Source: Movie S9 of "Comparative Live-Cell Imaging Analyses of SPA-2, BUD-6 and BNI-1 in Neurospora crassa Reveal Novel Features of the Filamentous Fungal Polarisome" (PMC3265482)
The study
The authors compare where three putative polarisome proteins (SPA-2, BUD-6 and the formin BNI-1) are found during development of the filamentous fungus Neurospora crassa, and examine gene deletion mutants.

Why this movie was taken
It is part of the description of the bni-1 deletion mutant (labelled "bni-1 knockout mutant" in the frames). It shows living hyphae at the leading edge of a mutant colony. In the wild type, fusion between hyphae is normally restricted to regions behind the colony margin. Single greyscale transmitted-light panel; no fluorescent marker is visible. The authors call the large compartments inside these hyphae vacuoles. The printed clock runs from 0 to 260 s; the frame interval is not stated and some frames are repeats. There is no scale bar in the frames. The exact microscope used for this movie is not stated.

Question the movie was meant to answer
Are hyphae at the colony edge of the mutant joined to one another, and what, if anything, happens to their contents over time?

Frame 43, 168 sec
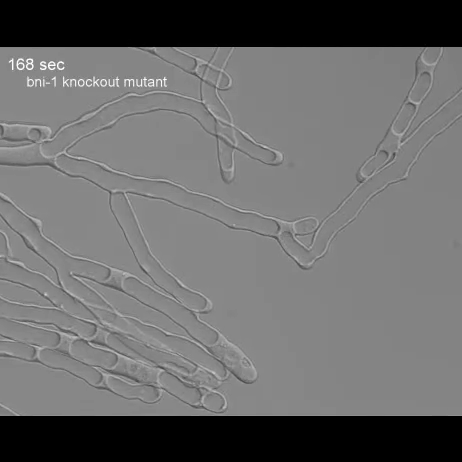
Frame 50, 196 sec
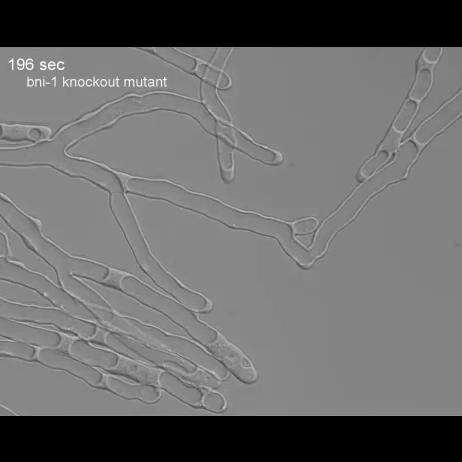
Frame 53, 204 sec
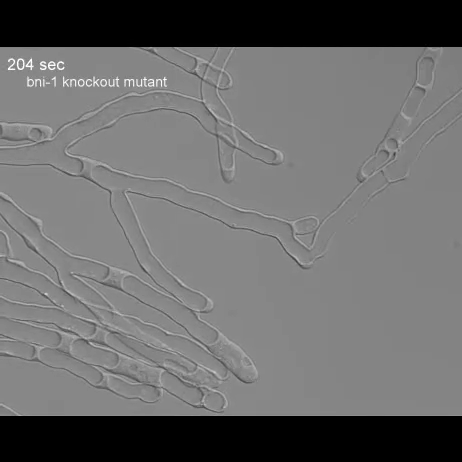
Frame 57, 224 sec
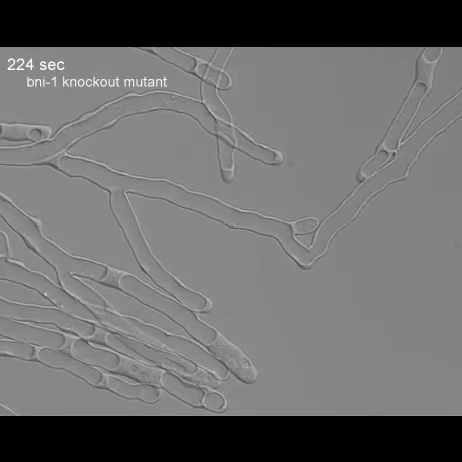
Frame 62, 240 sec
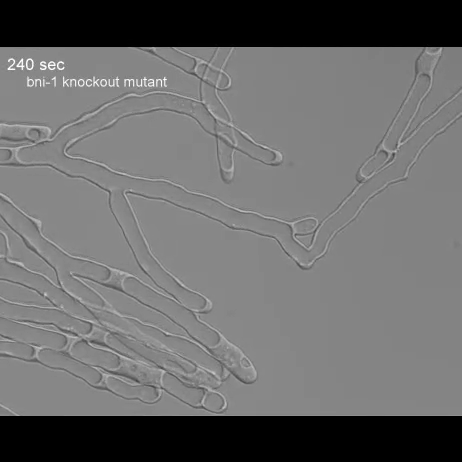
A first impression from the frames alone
Vacuole merger seems to leave boundary remnants inside the merged vacuole. Seen: at 176 s beads line the boundary between the two vacuoles. By 180-184 s the boundary is gone and specks lie in the arch, and they then drift along it with the flow. Established: in yeast, docked vacuoles can fuse around the rim of their contact, so the boundary membrane ends up in the lumen. Inference: these giant vacuoles may fuse the same way, shedding membrane and trapped cytoplasm into the sap, and the flow then carries this away. That would be a rare transmitted-light view of this route, and a way for vacuoles to take in cytoplasm. The specks could instead sit in the thin cytoplasm around the vacuole.

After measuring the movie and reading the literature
Specks appear where two giant vacuoles merge
In one of five vacuole mergers seen in a mutant Neurospora colony, granules on the partition between two giant vacuoles were set free and drifted along the hypha with the bulk flow; the other four, one at the same fork, released no visible specks at the time.

Two tests this claim needs cannot be run here. Transmitted light in one plane does not show whether a speck is inside the vacuole or in the thin cytoplasm around it, and without a marker it does not show whether a speck is membrane. The claim rests on one event: 1 of 5 mergers examined released visible specks at the time.

That event is real. At 172 s beads lie on the end of the arch vacuole where it meets granular stem cytoplasm. At 176 s a beaded film spans the arch mouth, with one bead already on the arch side. At 180 s the film is gone and specks are in the arch. Before this the axial strip shows only fixed features near its edge; during frames 46-52 moving spots of 7-17 units run near the mid-line. The condition that would have refuted the finding, free specks in the arch beforehand, is not met.

The specks move roughly as the fluid should. Over 12 s they average 3.3 or 5.0 px/s, depending on how they are linked, against a calculated mean flow of 3.4-4.7. This mildly favours the lumen. It is not proof: the faster linkage exceeds what simple tube flow allows in one interval at the measured widths, the slowing of specks and plug together is not significant (n = 6, p = 0.23), and several later specks lie off-axis.

The other four mergers narrow the interpretation. A thick arch plug collapsed onto the wall, though residuals there would hide small debris. A thin film in the V hypha vanished with nothing detected after an 8 s gap. The right chain shows nothing by eye. At the same fork a second boundary was lost at 228-232 s with no immediate specks at the arch mouth. One isolated speck appears in the arch at 252-260 s; I could not trace it to that merger or to another source.

So losing the boundary does not regularly produce visible debris. Granular cytoplasm caught in a beaded partition explains the single positive case better than membrane alone, but this is inference, at about 45%. Specks in the wall layer remain a serious rival at about 30%.

The passages and figures examined in the source paper (Figures 9 and 10) report vacuole accumulation and passage through pores, not merger or specks. The nearest work opened is the yeast intralumenal fragment pathway. What remains new is one unlabelled candidate in a hypha, and a case for imaging vacuolar membrane and cytosol markers together.

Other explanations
1. Granules in the thin cytoplasm between vacuole and wall: about 30%. For: projection cannot tell the upper or lower surface from the lumen; the arch plug's cytoplasm went to the wall; later specks lie off-axis. Against: overall speeds are 0.7-1.5 times calculated mean flow, where a layer on a fixed wall should lag (inference).
2. Yeast-type rim fusion with an excised membrane disc as the specks: about 18%. For: the film spans the tube one update before the specks. Against: no disc resolved, break not caught, and 4 of 5 mergers show no released fragment at the time; a bare membrane could be invisible. It could act together with trapped cytoplasm.
3. Motor-driven organelles: about 3%. Against: specks and plug both slow after 204 s, but not significantly correlated.
4. Granules already in the central vacuole: about 3%. Against: that lumen looked clear beforehand. The late speck at 252-260 s leaves some room.
5. Compression artefact: about 1%. Specks move over several updates; compression does weaken the negative cases.

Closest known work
Nearest, opened: PMC6299085. In budding yeast, vacuoles fuse around a vertex ring and the encircled boundary membrane is excised into the lumen as an intralumenal fragment and degraded; it credits Wang et al. 2002 (Cell), not opened. Same: docked vacuoles, boundary lost, material apparently released. Different: membrane markers there, none here; specks here look granular; 4 of 5 mergers released none visibly. Left as new: one unlabelled example in a hypha, carried by bulk flow, with membrane identity and location unproved.
PMC10732065 (opened): Neurospora starvation vacuoles and autophagy; no boundary remnants in passages read.
PMC10659295 (opened): guard-cell vacuole fusion model; the search terms found no relevant passage.
PMC9584418 (not opened): yeast protein down-regulation without ESCRTs.
PMC3004950 (not opened): Aspergillus oryzae takes organelles and nuclei into vacuoles by autophagosomes; a different route.
Ten searches of open-licence titles and abstracts found no hyphal case; that does not show none exists.

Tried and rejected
Whole-lumen speck energy was contaminated by walls. A first axial strip reached 6.7 before the event at a fixed wall feature; the mid-line was redrawn and frames re-run. The speed correlation is not significant and the fast linkage conflicts with simple tube flow at measured widths. Crossing the mid-axis cannot prove lumen in projection. The first version of this report missed the same-fork merger at 228-232 s, found on re-checking. Other movies are uninformative.

